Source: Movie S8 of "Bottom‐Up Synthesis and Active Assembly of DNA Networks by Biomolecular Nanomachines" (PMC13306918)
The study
A cell-free, purified-component system. Microtubules carry covalently attached primer and template DNA; Φ29 DNA polymerase extends this DNA by rolling circle amplification in a tube. The DNA-tethered microtubules are then put into a flow cell coated with kinesin motor proteins, and ATP is added so that the motors can drive microtubule gliding. The authors ask how the motors' activity affects the arrangement of the DNA.

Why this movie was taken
It follows neighbouring thin DNA fibres at the surface during such an assay. It is a confocal time series of the green channel only, in one panel. Green is DNA; the microtubules, shown in red in other movies of the paper, are not displayed here. Images were captured every 3.0 s and are played at 7 frames per second; many file frames are repeats (about 206 distinct of 1042). No clock or scale bar is visible in the supplied frames, and the scale, the DNA dye and the exact DNA incubation time and tubulin concentration for this movie are not given in the text available.

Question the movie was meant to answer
Do neighbouring DNA fibres change in position, brightness, thickness or contact with one another over time, and if so how?

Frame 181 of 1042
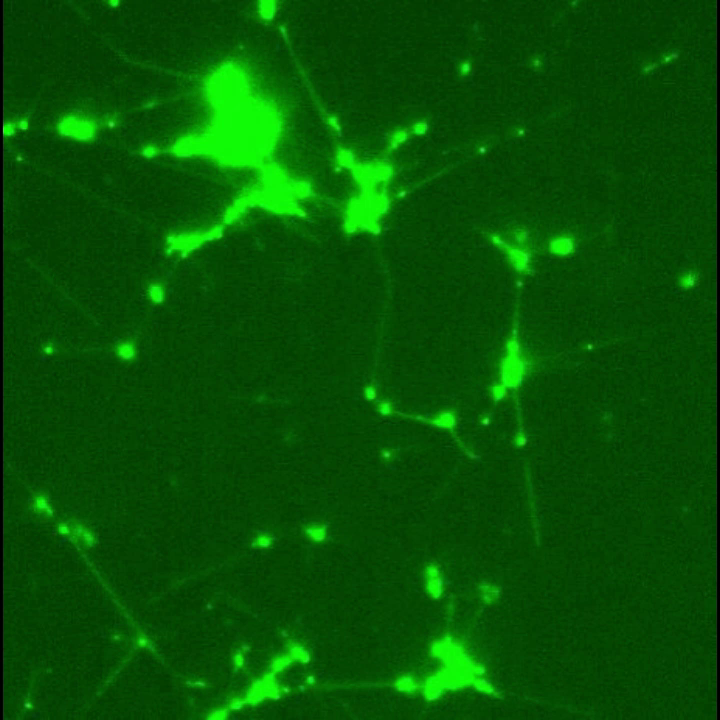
The DNA here is already unevenly distributed, mostly packed into dense aggregates that are linked or flanked by thin fibres. Φ29 polymerase copies a circular template repeatedly, making long, flexible, largely single-stranded DNA that remains tethered to microtubules and can entangle with DNA on others. Surface-bound kinesin heads hydrolyse ATP and step toward microtubule plus ends, so in gliding assays the filaments move minus end first. A moving microtubule should therefore drag its DNA; where that DNA is snagged on a neighbour, an aggregate or the surface, it could be drawn out into a fibre. The movie asks whether such fibres then shift, merge, thicken or break.

Many fibres run straight from aggregates or through small beads, which suggests tension, probably from earlier gliding, although flow during loading could also align DNA. The beads are probably local coils or tangles. One faint fibre descends from the central aggregate to a pair of beads along a gentle bow, so it is probably slack or held sideways; beyond them the strand turns sharply at another bead, a likely attachment or junction. The largest aggregates saturate the detector, so brightness cannot report their DNA content. With microtubules undisplayed, motor action must be inferred from DNA movement.

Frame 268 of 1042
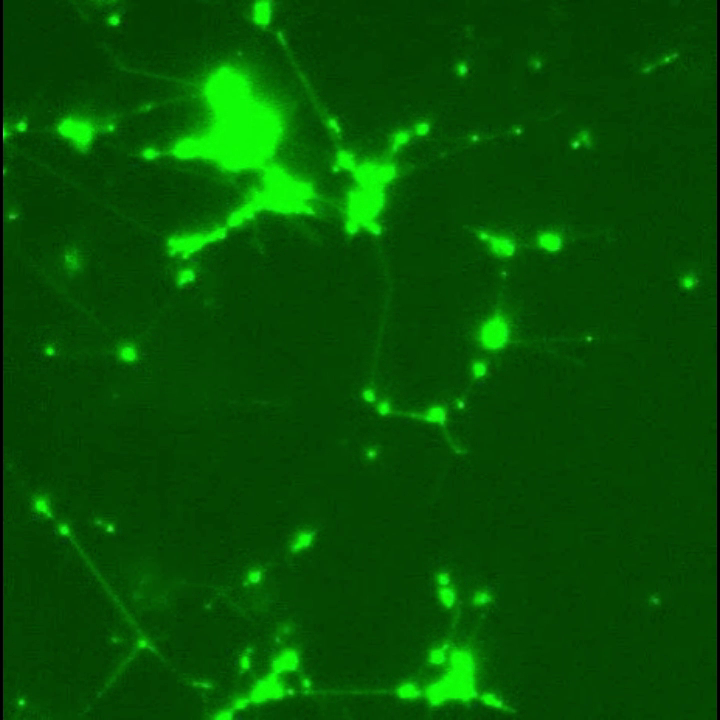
A loaded DNA link has probably given way, and its elastic network has recoiled. The spindle-shaped aggregate on the right was drawn out between an upper cluster and a lower bead with a faint tail. The tail bowed for about 20 s, so its far end was probably already losing tension. Then, within a single 3 s step, the lower strand and bead disappeared while the aggregate jumped toward the upper cluster, rounding up over the next few seconds. It then crept only slightly further, and the upper link ended shorter.

That fast-then-slow motion fits flexible DNA contracting after an anchor breaks or detaches. The bead may have been reeled in, or lost from focus. Kinesin pulling could have overloaded the link, but light-induced DNA breakage is also possible. The neighbouring beaded strand swung along with the aggregate, suggesting mechanical coupling without merging.

Two other neighbours did come together. About 12 s earlier, beside the central aggregate, the lower of two thin fibres running toward the upper right jumped within 3 s onto the upper one. Their outer parts now form one line while their roots still fork, as partly zipped fibres would; lost tension or sticking could explain it. The bowed fibre and lower-left junction barely moved, so both rearrangements are local.

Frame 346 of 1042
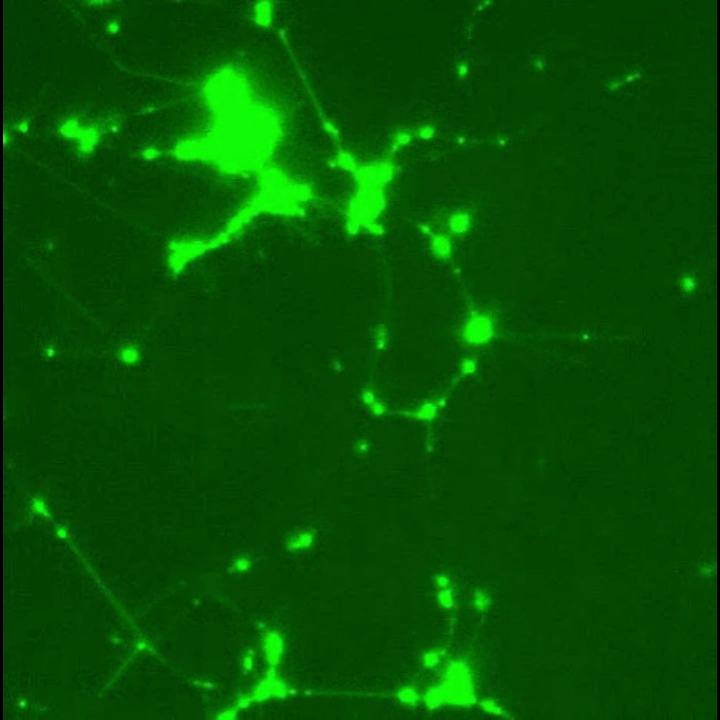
Kinesin-driven transport is now probably visible. A small DNA doublet travels from the upper right, crosses the round companion and the upper cluster, and reaches the bowed fibre, its two parts drawing apart on the way, while a single bead crosses the field from the lower right and passes just below the same fibre's beads. They move at about 0.4–0.6 µm/s for tens of seconds on different courses while the lower-left junction stays put, so drift or uniform flow is unlikely. Microtubules in another movie of this study glide at about 0.7 µm/s, so DNA riding on hidden gliding microtubules fits.

The anchored network is also moving. The upper cluster shifts toward the bowed fibre throughout and its round companion closes in without fusing, quickly at first as the companion's own faint side strand swings and disappears. The large rounded aggregate and the beaded strand follow only partly, so their links transmit force against other attachments. This sustained motion suggests active pulling beyond the earlier recoil. The junction's tail swung within 3 s, then held.

The bowed fibre has not clearly thickened; the doublet may only be passing over it. A bead has joined the largest aggregate's lower arm, so contact can become lasting attachment, probably by entanglement.

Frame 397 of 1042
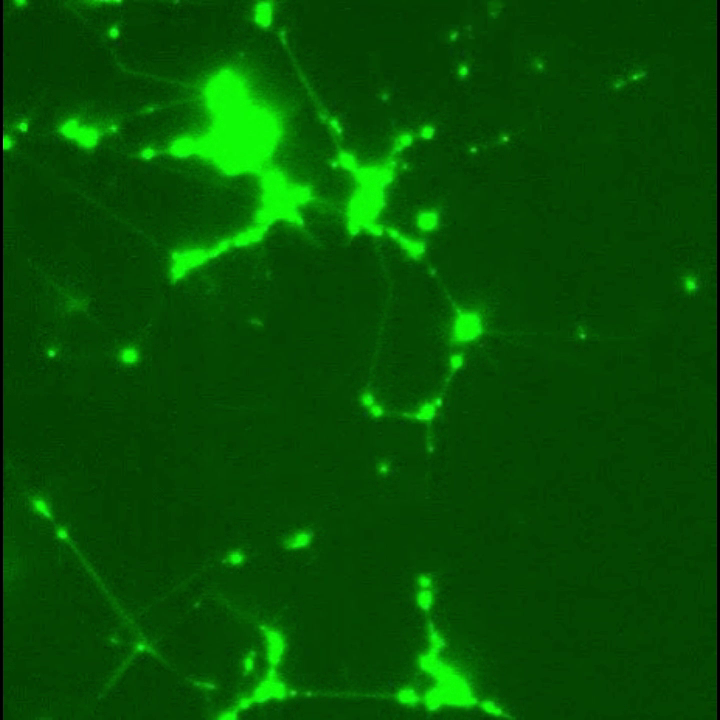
The anchored network is still being pulled, and a gap between DNA bodies has almost closed. The upper cluster advances steadily and stretches into a wedge whose tip reaches the edge of the central aggregate, its round companion close behind. The large rounded aggregate follows only partly, so the cluster is probably pulled at its front, by motors on hidden microtubules or an unseen strand, while its tether resists. The final contact may be touch rather than fusion.

At the lower right, two neighbouring thin strands collapse together within 6 s. They had stood side by side on the same aggregate, each capped by beads. The outer strand first curls toward its neighbour and its bead blurs; then bead and strand are gone, the inner strand has shifted sideways and its base is a thick arm. This suggests a second loss of tension, with the slack strand wrapping onto its neighbour or drawing into the aggregate: neighbouring fibres can combine abruptly.

Not every encounter does this. The doublet runs down the bowed fibre to the lower beads and disappears; the fibre looks no thicker and the beads return to their earlier signal, so little or no DNA stayed. What is probably the same single bead passes the central aggregate uncaptured.

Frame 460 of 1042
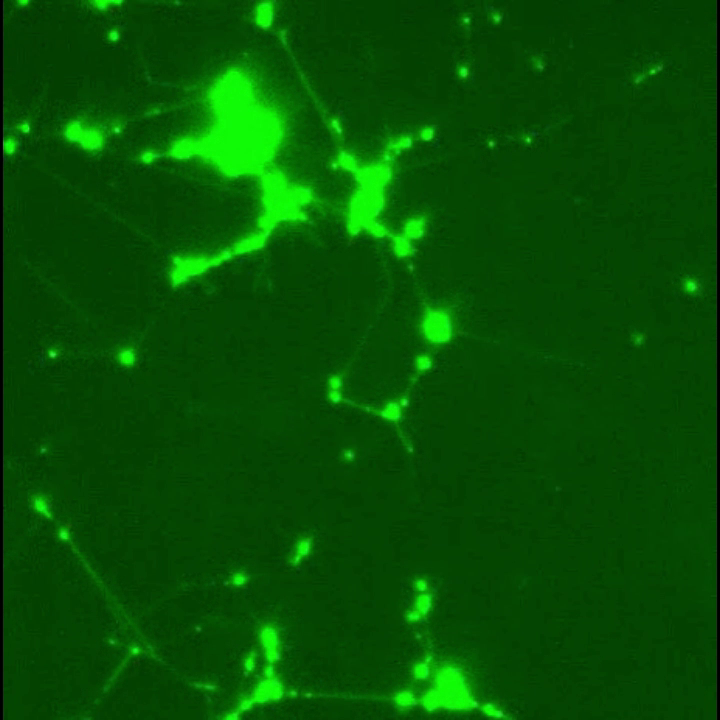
The lower DNA network is still being pulled sideways, and one of its restraints probably fails. The bead pair below the bowed fibre begins a steady move away from the right-hand tether and stretches its link to the junction bead, while the large rounded aggregate barely shifts. Then, within 3 s, the aggregate jumps about 1.3 µm the same way and the bead on its side tether jumps nearly 4 µm outward. Opposite recoil fits rupture or slippage of a tensed link, although a faint tail remains on the aggregate, tilted away from that bead. The pair's earlier movement suggests motors on hidden microtubules loaded the link; isolated surface beads on either side stay put, so drift is unlikely.

The bowed fibre swings mainly below its bend, so the bend is probably pinned. The upper cluster draws in, and its companion now touches it.

The lower-right arm, formed from two strands, separates along its length into upper beads and a base bead joined by faint strands. The outer strand and its bead do not reappear in their former place, so the collapsed DNA seems to have been gathered into beads rather than released.

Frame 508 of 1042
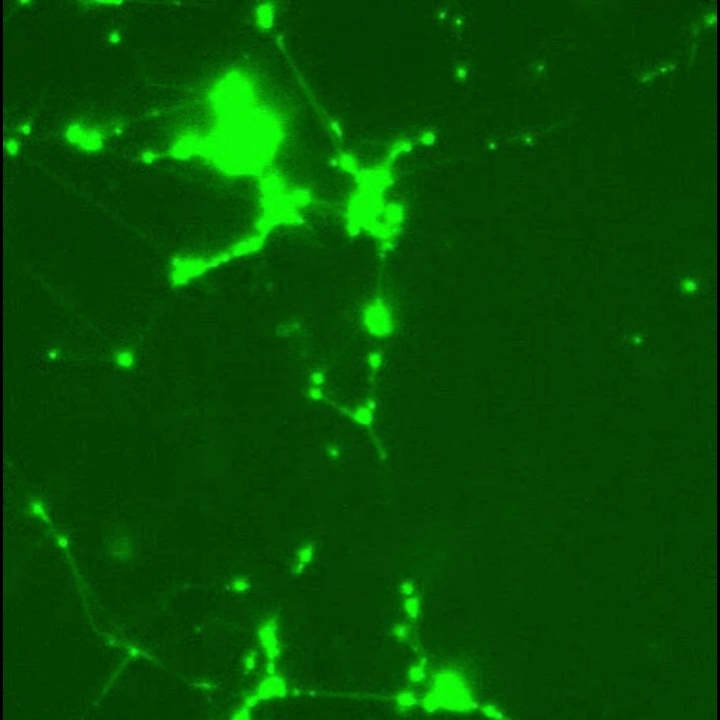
The right-hand DNA network loses its last visible sideways restraint and straightens, bringing two neighbouring fibres together. The large rounded aggregate swings almost 4 µm toward the bowed fibre over about 18 s, its faint side tail disappearing partway through, then nearly stops once its strand hangs almost straight below the upper cluster. That slowing fits relaxation to a new force balance, though motor pull on the bead pair probably continues: the pair keeps creeping the same way.

The aggregate halts where it meets the bowed fibre's bend. The fibre's upper half lands on the cluster link, and the two form a single tether about twice as bright as either had been, close to the sum of both. The lower half now runs from the aggregate to the bead pair. This is bundling, but it is still loose: within about 15 s a faint second strand shows again beside the link. The round companion and its neighbouring bead fold against the cluster.

At the lower left, a previously straight strand bows and then kinks onto a small bead beside the junction, as its upper beads shift slightly toward it. Slack or a sideways pull can thus also bring neighbours into contact.

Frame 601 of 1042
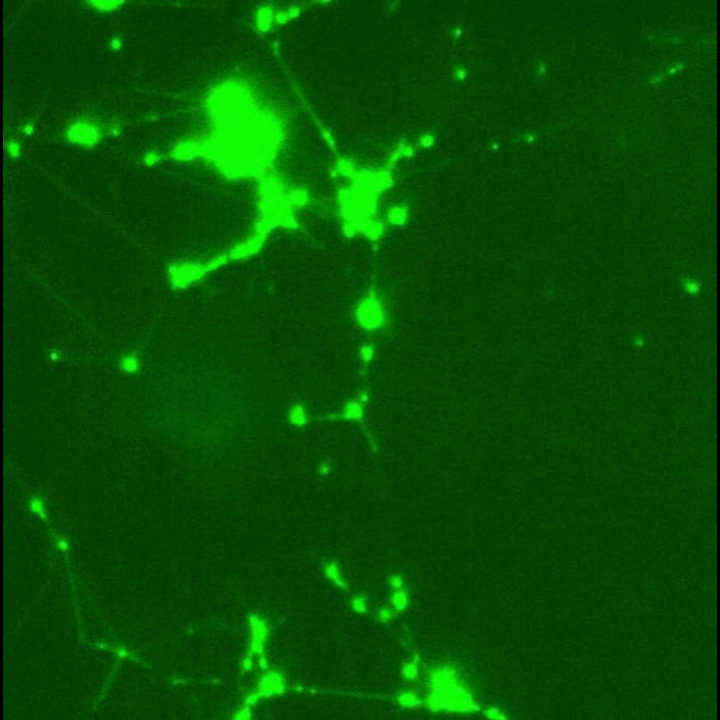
A second support of the bead pair below the large rounded aggregate gives way, after slow loading, and two neighbouring fibres end as one tether. For most of the interval the upper cluster, aggregate and bead triangle creep together toward the central aggregate, which fits continued pulling by motors on hidden microtubules. The cluster link stays double, its fainter strand bowing out beside the main one. Then, within 3 s, the faint strand from aggregate to pair vanishes and so does the second strand above, leaving one narrow, bright line. Both were probably parts of the old bowed fibre, released together; its DNA may have closed onto the link or drawn into the aggregate.

In the same step the pair swings away from the aggregate and packs into one body, while its link pivots about the almost stationary junction bead without shortening. A small nearby particle jumps the same way, so an unseen strand or microtubule may have been pulling on both.

Farther down, a bead with a faint trailing strand moves up beside the elongated doublet, probably by recoil. Both then creep toward the lower-right arm, whose beads lean toward them, nearly bridging the gap.

The round companion separates from the advancing cluster, so that contact was not lasting.

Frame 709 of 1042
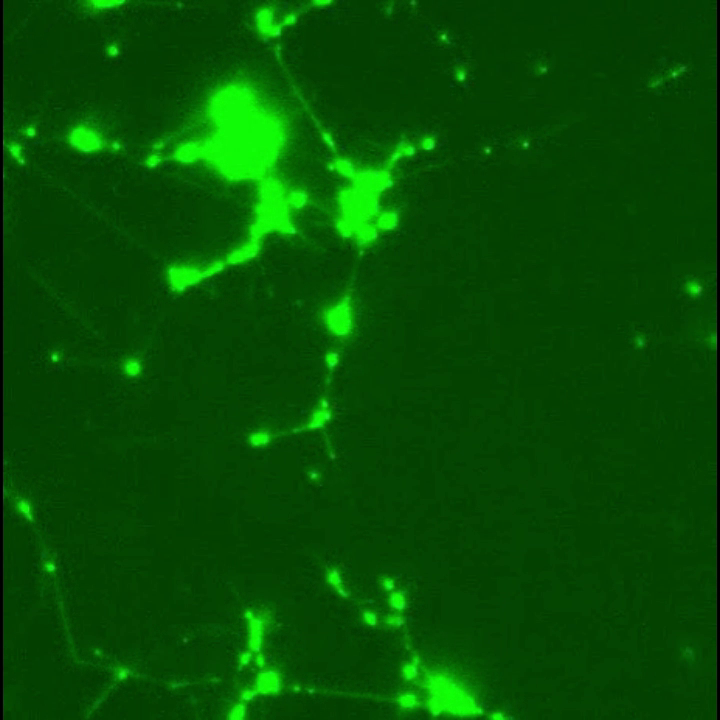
Neighbouring fibres beside the largest left-hand aggregate bundle into a thicker one. Of three strands fanning out from its left side, the short upper strand, already free at its far end, swings down onto the beaded middle strand over about 10 s. Two ridges of equal brightness become one that is about a third brighter and nearly half again as wide. Within another 10 s this bundle lets go of the bead beyond it and swings down to touch the lower arm. Lost end tension, so that slack DNA falls onto its neighbours, would explain the order; motors may have loaded the ends.

The released chain is meanwhile dragged sideways, slowly at first. Its packed body elongates along its link, then body, junction bead and large rounded aggregate all move, mostly in the second half, while the upper cluster hardly shifts. Late on, junction and body jump about 1 µm within 3 s as the junction's tail swings, and the aggregate follows gradually. Isolated beads do not move, so a restraint on the chain's lower end probably slipped under pull from hidden microtubules.

At about the same time the lower-left beaded strand jumps toward its junction and its fainter neighbour disappears. The travelling bead repeatedly touches and parts from the lower-right arm. The round companion touches the cluster again.

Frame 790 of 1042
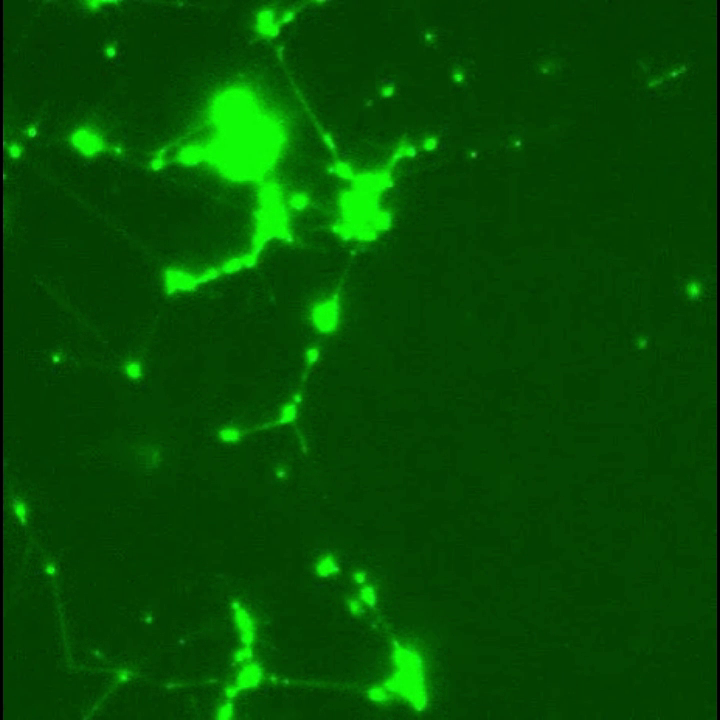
The lower-right DNA aggregate probably loses a restraint and recoils, drawing its neighbours together. Within 3 s it jumps toward the beaded cluster at the other end of its horizontal strand, loses its outer tail and bead, and then nearly stops. The strand shortens and the cluster shifts away, as expected if that tensed strand is taking up released slack.

The elongated doublet then compacts. The travelling bead presses once more against the arm's base bead, rejoins the doublet within about 6 s, and both pack into one body. This fits a stretched strand collapsing, after contacts with the arm that never held.

Beside the largest left-hand aggregate, the bundle that had just reached the lower arm joins its end bead at the tip within about 3 s and stays there for the rest of the interval. Three separate strands have therefore become one forked, bright extension, so bundling can last.

The released chain keeps swinging beneath the stationary upper cluster, more at its lower end. The former pair's link no longer lengthens, and a separate particle below keeps pace, so pull probably also enters near the junction bead, perhaps through hidden microtubules. Static isolated beads argue against stage drift, though local flow remains possible.

The round companion now blends into the upper cluster, but earlier contacts reversed.

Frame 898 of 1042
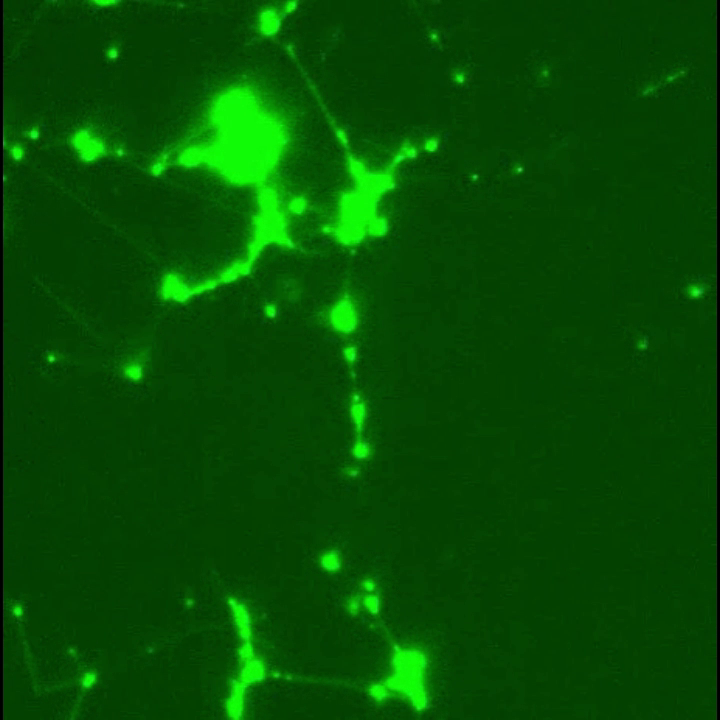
The released chain loses the sideways pull at its lower end, and its two arms come together into a thicker link. For about 45 s it barely moves, so its forces are probably balanced. Then, within 3 s, the former pair swings over 3 µm toward the junction bead and their link shortens. About 9 s later, in two further steps, the large rounded aggregate jumps back about 1 µm and the pair snaps beneath the junction, so the chain hangs nearly straight below the upper cluster. This fits tensed DNA recoiling after a hidden microtubule or strand detached or broke. The junction's free tail now lies along the pair's link. The combined link carries about twice the signal of the old one per unit length; it is also about half as long, so both bundling and contraction contribute. The separate particle below swings along too, so it is probably tethered to the chain.

A moving particle crosses the arm of the largest aggregate at about 0.6 µm/s and stops just beyond it, beside a dangling strand that may have caught it.

At the lower left, the bent fibre first loses its top bead and shortens. Late on, within 3 s, its junction jumps away from the beaded aggregate as the faint strand between them disappears, which suggests rupture.

The round companion is distinct again at the cluster's edge, so it had not fused.

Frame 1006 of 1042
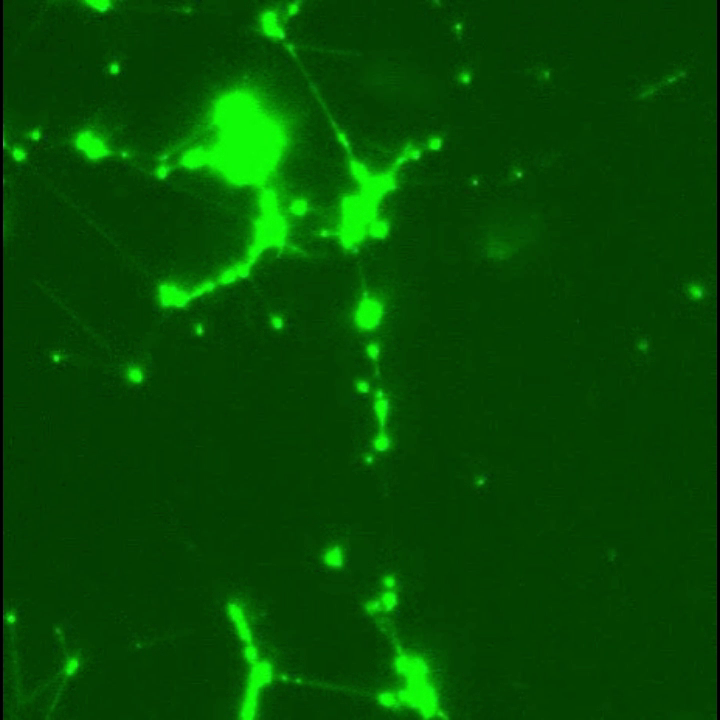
The released DNA chain is now drawn to the side opposite its earlier pull. It creeps for about a minute, slowing late, until the tether from the nearly fixed upper cluster tilts the other way. The large aggregate and the former pair shift by similar amounts, as do the beads on top of the lower-right aggregate. Hidden microtubules or a shared unseen strand could be pulling both; a very faint tail now points from the chain toward those beads. Continued recoil could explain the slowing. The separate particle below moves the same way but somewhat less than the chain, as expected if its tether is slack or if something else also holds it.

A small bead enters from the right edge, travels persistently at 0.4–0.5 µm/s to the chain and appears on its far side without clearly slowing, so it probably passed rather than attached. The chain shortens slightly in that last step, perhaps nudged or relieved of a pull. Another bead travels up past the stationary left-hand DNA, consistent with transport by gliding microtubules, and early on a third crosses the large aggregate and is lost at the upper cluster.

The lower-left junction keeps moving away from the beaded aggregate, the aligned lower link stays bright, and the round companion remains distinct.

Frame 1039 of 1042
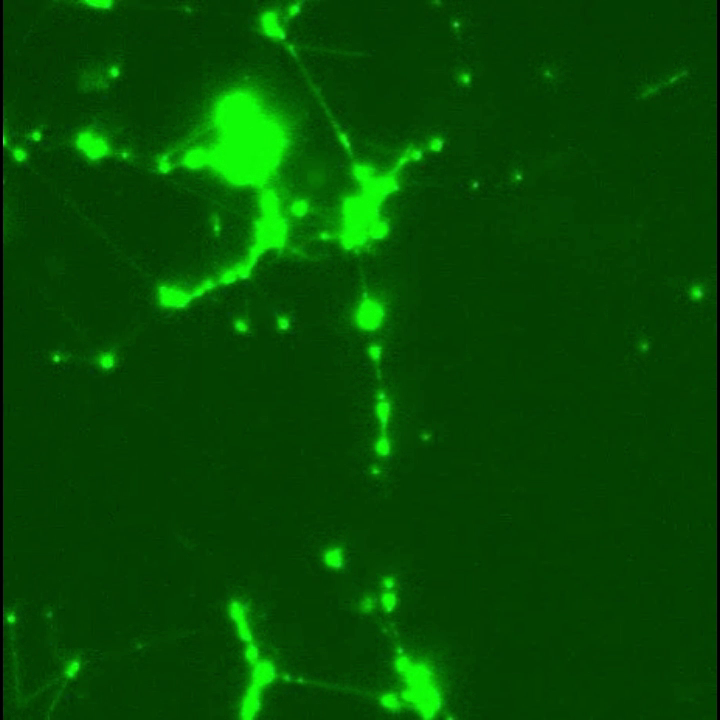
Moving DNA particles cross anchored fibres without being captured, while one held bead probably loses a restraint. Over about 20 s, a small particle nears the beaded arm of the largest aggregate, stalls beside it for almost 10 s and is lost against it. What is probably the same particle then emerges on the far side and moves off at about 0.4–0.5 µm/s, no faster than it had approached. The arm scarcely deforms, so this fits a particle carried by a hidden gliding microtubule, briefly snagged and then freed. The bead that crossed the released chain continues at about 0.4 µm/s past another bead without joining it, confirming that it did not attach to the chain.

Below the arm's tip, a nearly stationary bead jumps within about 3 s toward its neighbour on the left, just after a small particle appears beside it, then nearly stops. This suggests recoil after a strand slipped or broke, although the particle may have pulled it.

The chain has almost stopped creeping, so its forces are probably near balance. Its lower end extends slightly, so the last shortening was not lasting.

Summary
Φ29-made DNA stays tethered to microtubules and tangles into aggregates, beads and thin links. Surface kinesins, powered by ATP, presumably drag hidden microtubules and load this elastic network.

Counting from frame 181 at 0.7 s per file frame (201 images, 3 s apart), a link gives way at about 40 s, and the spindle-shaped aggregate recoils and rounds up. By 2.5 min its upper cluster has been drawn to the central aggregate and two lower-right strands have collapsed together. Side restraints fail at about 3–3.5 min and the chain straightens onto the bowed fibre. Just before 5 min the bead pair loses its support and packs into one body. At about 6 min three strands beside the largest left-hand aggregate bundle in turn. The chain is dragged sideways until about 7 min, released at 8 min, and pulled gently the opposite way before nearly stopping by 10 min.

Slow loading thus alternates with recoil, often within a single 3 s step. The largest left-hand aggregate mostly stays put, so the network is mobile only where its anchors yield.

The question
Yes for position and contact, and in a few places for thickness. Fibres swing, stretch, shorten, bow, meet and detach (frames 397, 601, 790, 1039). Some meetings last and leave a brighter fibre. The bowed fibre lands on the cluster link by 508, is briefly double, and ends as one tether about twice as bright as the original link (601). Two left-hand strands become one brighter, wider strand that then joins a third (709, 790). The junction's tail aligns with the pair's link, which then carries about twice the signal per length to the end (898, 1039), partly because it also contracted. Other contacts reverse, including those of the round companion.

Thickening came in abrupt steps when slack or released strands fell onto neighbours, not as steady growth. Isolated beads hold their brightness, so bleaching is not a large effect, but saturation hides changes in the big aggregates. Overlap cannot be separated from fusion, and kinesin's role is inferred, without visible microtubules or a no-ATP control. Small particles travel at 0.4–0.7 µm/s, similar to the roughly 0.7 µm/s of gliding microtubules in another movie of this study, which supports it.

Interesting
1. Links fail abruptly, then recoil and nearly stop (268, 460, 898). The network probably stores elastic tension until DNA breaks or an attachment slips; the same release often brings neighbours together. I am fairly sure of recoil, but unsure of its cause. Test with varied light dose, oxygen scavenging, ATP removal and simultaneous microtubule imaging.

2. Beads persist while links change length, yet some bodies deform: the spindle rounds up (268) and the packed pair elongates (709). Beads may be coiled DNA that stores or releases length; magnesium pyrophosphate, which co-crystallises with rolling-circle DNA [PMC8450075], could also contribute. Confidence is low to moderate. Test with unsaturated intensity measurements, pyrophosphatase and calibrated stretching.

3. Some particles cross fibres uncaptured, one after a stall of almost 10 s (1006, 1039), while another stops beside a dangling strand (898) and other DNA bodies join. Capture may need free ends, slack or sufficient contact time, or the passing particles may lie at another height. Confidence is moderate for passage and low for mechanism. Test with fast z-stacks, two-colour DNA and varied magnesium or DNA length.

